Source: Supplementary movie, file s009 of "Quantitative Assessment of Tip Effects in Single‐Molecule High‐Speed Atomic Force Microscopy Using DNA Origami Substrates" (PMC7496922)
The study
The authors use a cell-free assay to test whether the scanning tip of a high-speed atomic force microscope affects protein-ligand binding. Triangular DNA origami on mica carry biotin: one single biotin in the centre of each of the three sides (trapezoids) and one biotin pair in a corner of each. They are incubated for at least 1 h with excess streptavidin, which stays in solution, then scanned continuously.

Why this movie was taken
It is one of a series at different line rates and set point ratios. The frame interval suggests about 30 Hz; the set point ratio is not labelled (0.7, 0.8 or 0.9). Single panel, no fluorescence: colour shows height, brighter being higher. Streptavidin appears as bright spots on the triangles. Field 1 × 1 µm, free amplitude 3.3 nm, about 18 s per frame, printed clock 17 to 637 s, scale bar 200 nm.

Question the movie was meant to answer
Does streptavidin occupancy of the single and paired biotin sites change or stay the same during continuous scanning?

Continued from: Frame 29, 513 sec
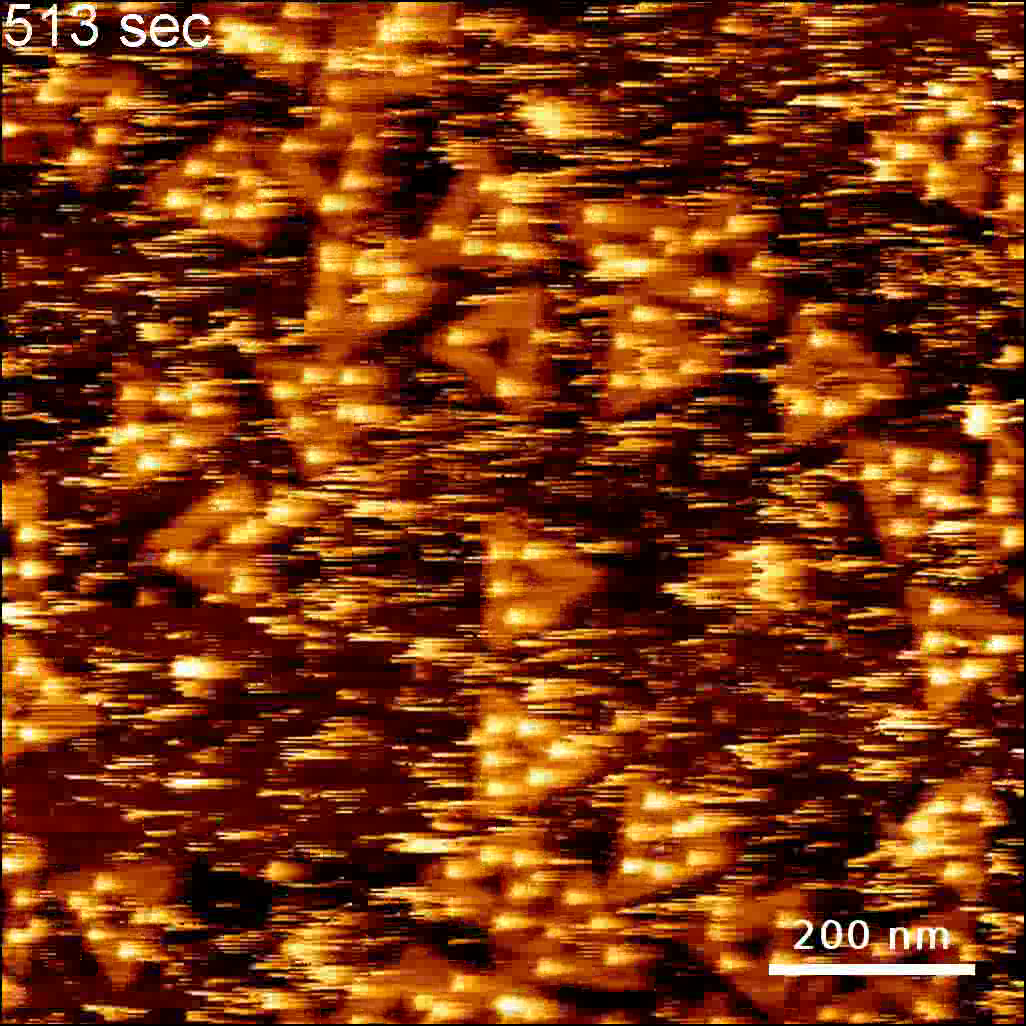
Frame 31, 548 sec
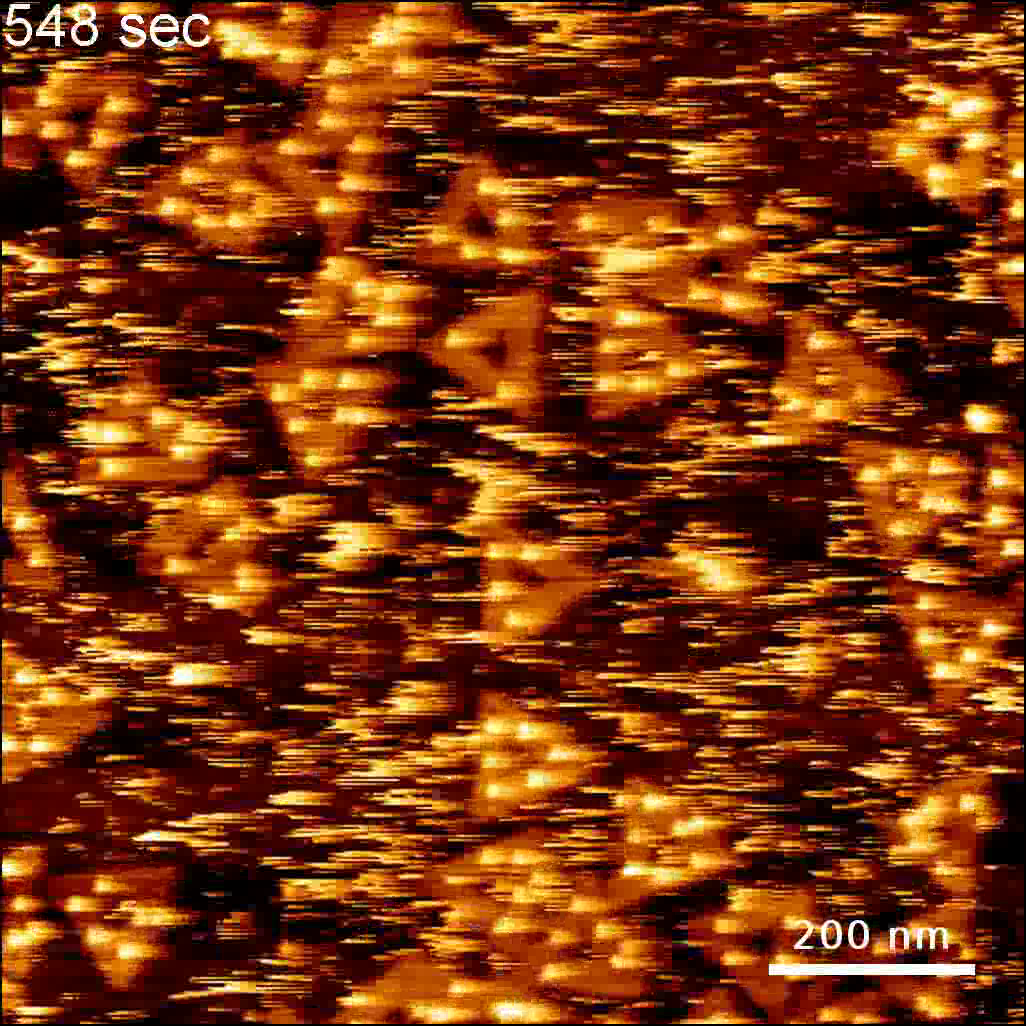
Occupancy is steady over these two passes, with earlier vacancies kept. The triangle directly below the central one shows the same six-spot pattern, and the central triangle keeps its four regular spots while its loose lower-rim spot stays missing. The single sites emptied on the upper-left neighbour, on the triangle to the right of the patch group and on the upper side of the triangle beneath the patch remain empty, and the corner spots beside them remain filled. Free streptavidin therefore does not quickly restore sites that have let go, perhaps because the biotin strand left with the protein or because refilling simply takes minutes.

The far-left origami moves most. It turns within about one pass, between 531 and 548 s, and now presents a flat side to its lower neighbour, carrying several spots. The neighbour is smeared, and whether it turned cannot be told. Higher up, a triangle blurred at 513 s resolves by 531 s with an open cavity and several spots, probably because it shed loose material.

The tall patch is compact again by 548 s, so the flattening I noted at 513 s was not lasting clearance. A new irregular body touches a corner of the central triangle without displacing its regular spots. It is probably loose protein or an origami piece.

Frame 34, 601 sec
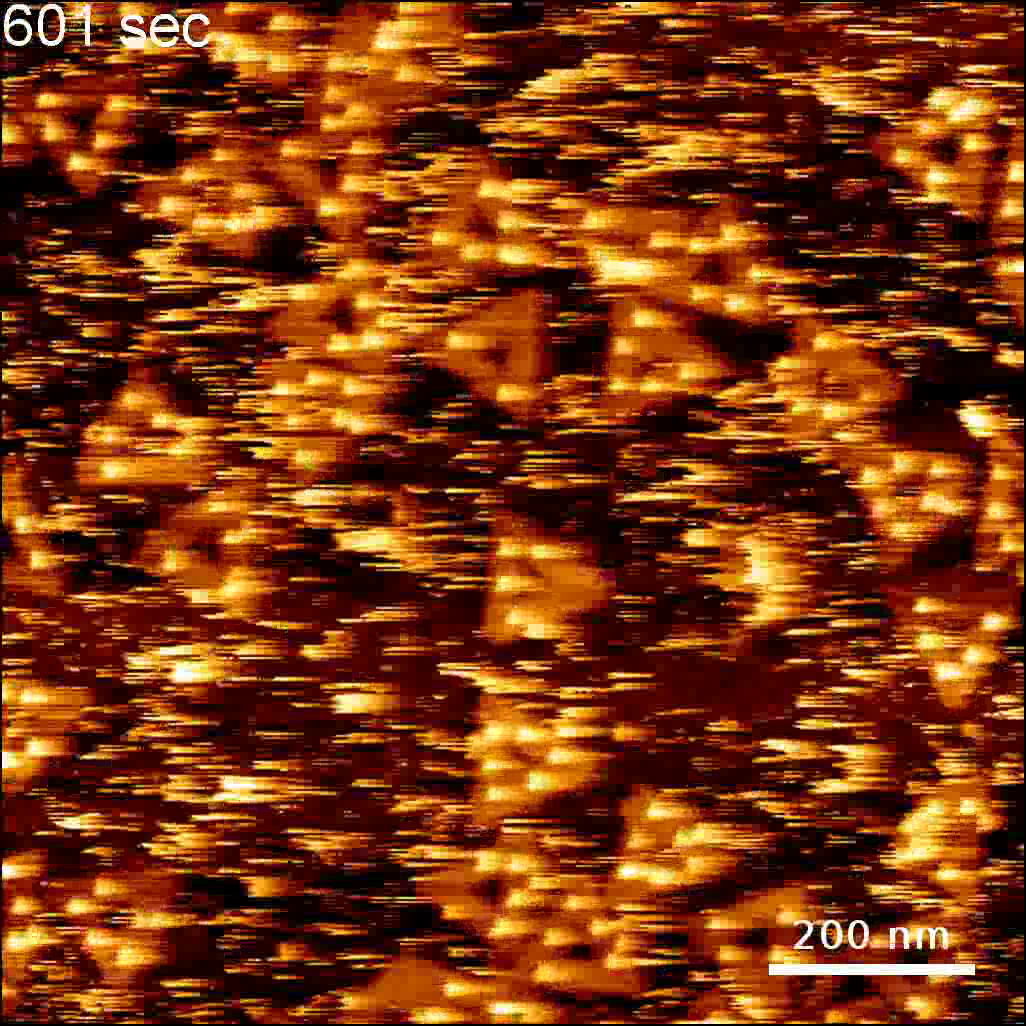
Pair-bound streptavidin holds through ten minutes of tapping. The triangle directly below the central one repeats its six-spot pattern on every pass, and the upper-left neighbour keeps its two corner spots. That neighbour's emptied single sites are still vacant, one for nearly six minutes and the other for nearly four, and so are those on the upper side of the triangle beneath the tall patch and on the triangle to the right.

On the central triangle, the loose spot on the lower rim reappears at 601 s after about two minutes of absence and broadens the spot beside it. It lies off the regular six-site pattern and has blinked before, so protein settling weakly at the origami edge is more likely than binding to a designed biotin. The central triangle's regular spots and bare flank are unchanged.

The DNA–mica contacts keep slipping. Left of centre, one triangle has an apex pointing up by 566 s, while its lower neighbour points an apex left at 566–584 s, then blurs. The triangle beneath the tall patch shifts sideways with its spots largely preserved, reopening a strip of mica beside the patch pair.

The body touching the central triangle's corner is gone by 566 s, leaving the nearby spots intact, so that contact was loose. The body to its right changes shape every pass and ends as a crescent farther away, probably weakly held protein or an origami piece.

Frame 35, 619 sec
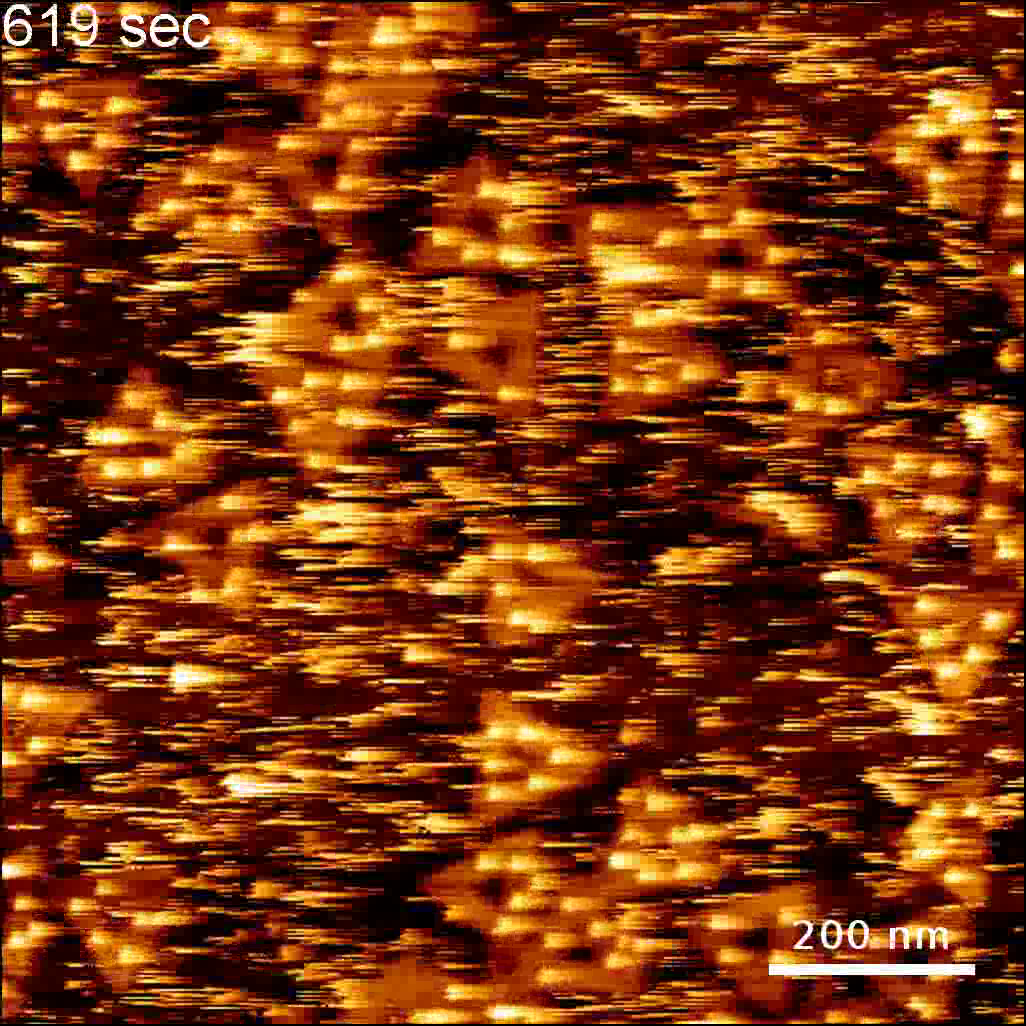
Biotin-bound streptavidin stays put over this pass while loose protein around it rearranges. The triangle below the central one repeats its six-spot pattern, and the sparse upper-left neighbour keeps its two corner spots although streaks of mobile protein now crowd its edge. That free streptavidin does not fill the two single sites that lost their protein at about 247 and 371 s. Those biotins once worked, so the vacancy is not a folding defect; the strand may have been pulled out with the protein, or the wait may be chance. The never-filled third side still favours missing or inaccessible biotin.

On the central triangle, the loose spot on the lower rim is still present, now streaky, so its return at 601 s was not a one-frame blur. The streakiness fits protein that moves between scan lines. Beneath the tall patch, loose material smears the triangle's upper corner spot, which cannot be scored as lost; its lower spots persist. A triangle at far left shows a second distinct spot along its base, a possible binding event, but one frame cannot exclude trapped protein or better tracking.

The crescent beside the central triangle is replaced by two separate bodies, suggesting that the tip broke or displaced a weakly held cluster.

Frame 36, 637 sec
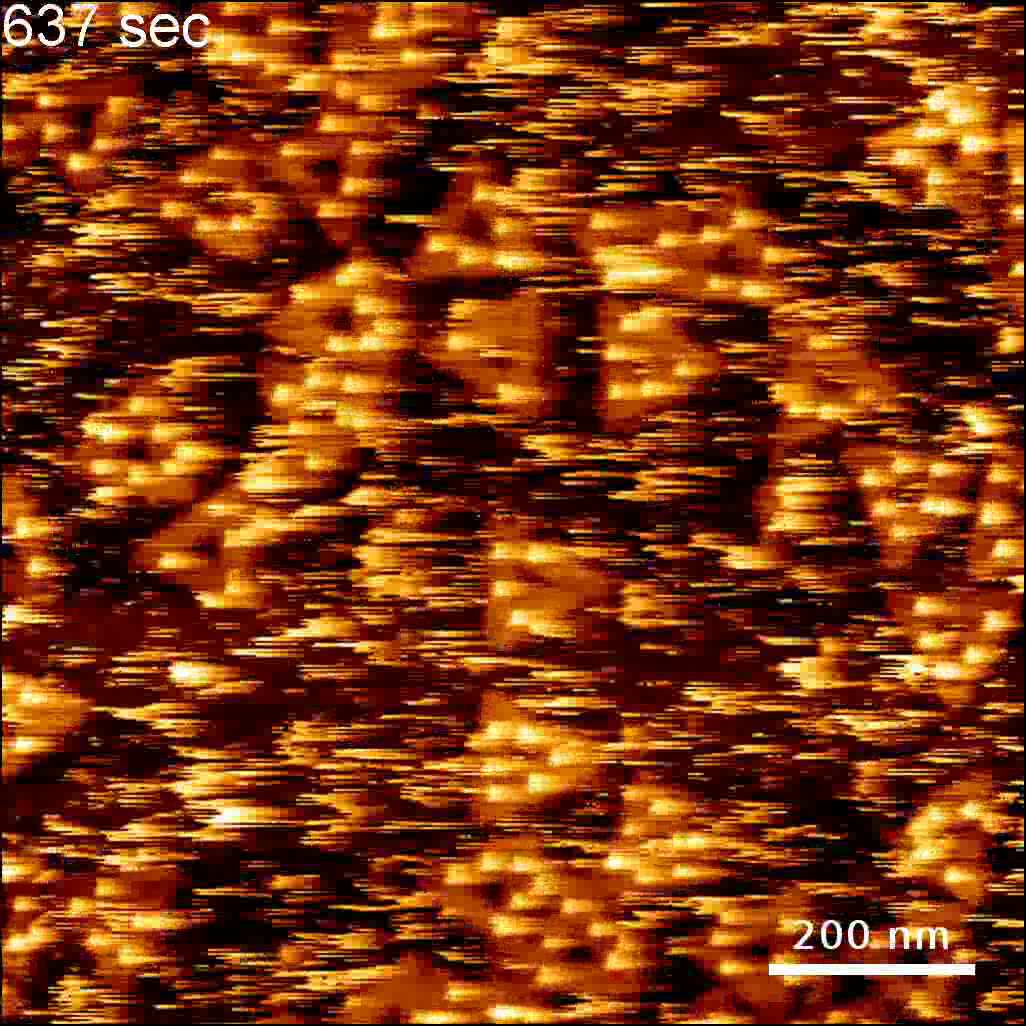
On the last pass the paired sites are still loaded, while several single sites have lost their streptavidin. Beneath the tall patch, the triangle's smeared upper corner spot is distinct again beside its lower ones, so loose material had hidden it rather than the tip removing it. The far-left triangle now looks turned, with about six spots around an open cavity, so its extra base spot at 619 s cannot count as binding. The triangle below the central one keeps all six spots. The upper-left neighbour keeps two of its original four, both at corners, and loose protein now streaks its cavity. A tall smear disappears from one triangle's flank, an elongated body appears farther down, and the two bodies beside the central triangle change again.

Over about ten minutes, in six triangles that can be matched throughout, all 16 loaded corner (pair) sites stay loaded. Of 15 initially loaded single sites, five empty at some point; one refills lastingly, another refills and empties again, and 11 are loaded at the end. Tapping probably opens single tethers, and a second tether protects the pair. In other work under high-speed AFM, occupancy of one-biotin sites fell by about 40%, and that of two-biotin sites by no more than about 10% [PMC11475364]. Release and refilling within one 18 s pass would still go unseen.

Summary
Each DNA origami triangle works as a nanoscale binding board: three single biotins and three biotin pairs hold streptavidin, while a weaker contact, probably cation bridges, holds the DNA on mica. At 17 s most triangles already carry several streptavidins. Corner (pair) sites keep them through 637 s of tapping, but single sites along the sides exchange. The triangle beneath the tall patch loses one by 53 s and another by 247 s, regains them at 300 and 424 s, and loses the first again by 495 s. The upper-left neighbour of the central triangle loses one by 247 s and a second by 371 s, ending with two corner spots. The triangle to the right of the patch group loses one at 460 s. The triangle below the central one keeps all six.

The DNA–mica contact also yields: two triangles joined at the tall patch turn by 283 s, and the upper one turns again by 336 s and rocks at 424–442 s; the far-left triangle turns at 531–548 s. These moves carry most spots along. Weakly adsorbed protein on mica shifts patchily throughout. The order of persistence is therefore paired sites, then single sites, with loose protein least stable.

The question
Occupancy changes at single sites and stays the same at paired sites, as far as it can be followed. In six triangles matched throughout, all 16 loaded pair sites stay loaded, while five of 15 loaded single sites empty at some point and 11 are loaded at the end. The clearest evidence is the upper-left neighbour at 230, 247, 354 and 371 s, against the unchanged triangle below the central one. The bond normally lasts days [PMC11475364], so the tip is the likely cause, but there is no unscanned area to compare. The sample is small, turning and smearing make other triangles unscorable, release and refilling within one 18 s pass would be invisible, and one unlabelled set point cannot show how force matters.

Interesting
1. Emptied single sites refill slowly or not at all. On the triangle beneath the patch, refilling took about four and three minutes; on the upper-left neighbour, two sites stayed empty for more than six and four minutes. The vacancies are clear. That the tip sometimes pulls out the biotin strand with the protein is a guess. Adding fresh biotin strands during scanning, or labelling them, would test it.

2. Two triangles stay joined at a tall patch while the upper one rocks. Streptavidin has four pockets, so it or a small aggregate might bridge biotins on both. The persistence is clear, but bridging is a guess. Monovalent streptavidin, or excess free biotin added before the triangles meet, should reduce such joints.

3. Some spots sit on the outer rim, off the regular six-site pattern, and blink: the central triangle's is absent at 70, 265 and 477–584 s, then back at 601 s, and the right-hand triangle's is gone at 194 s, back by 230 s, and gone again from 318 s. I think this is weakly held streptavidin at the DNA edge, with moderate confidence. Biotin-free triangles scanned with and without streptavidin would test it.

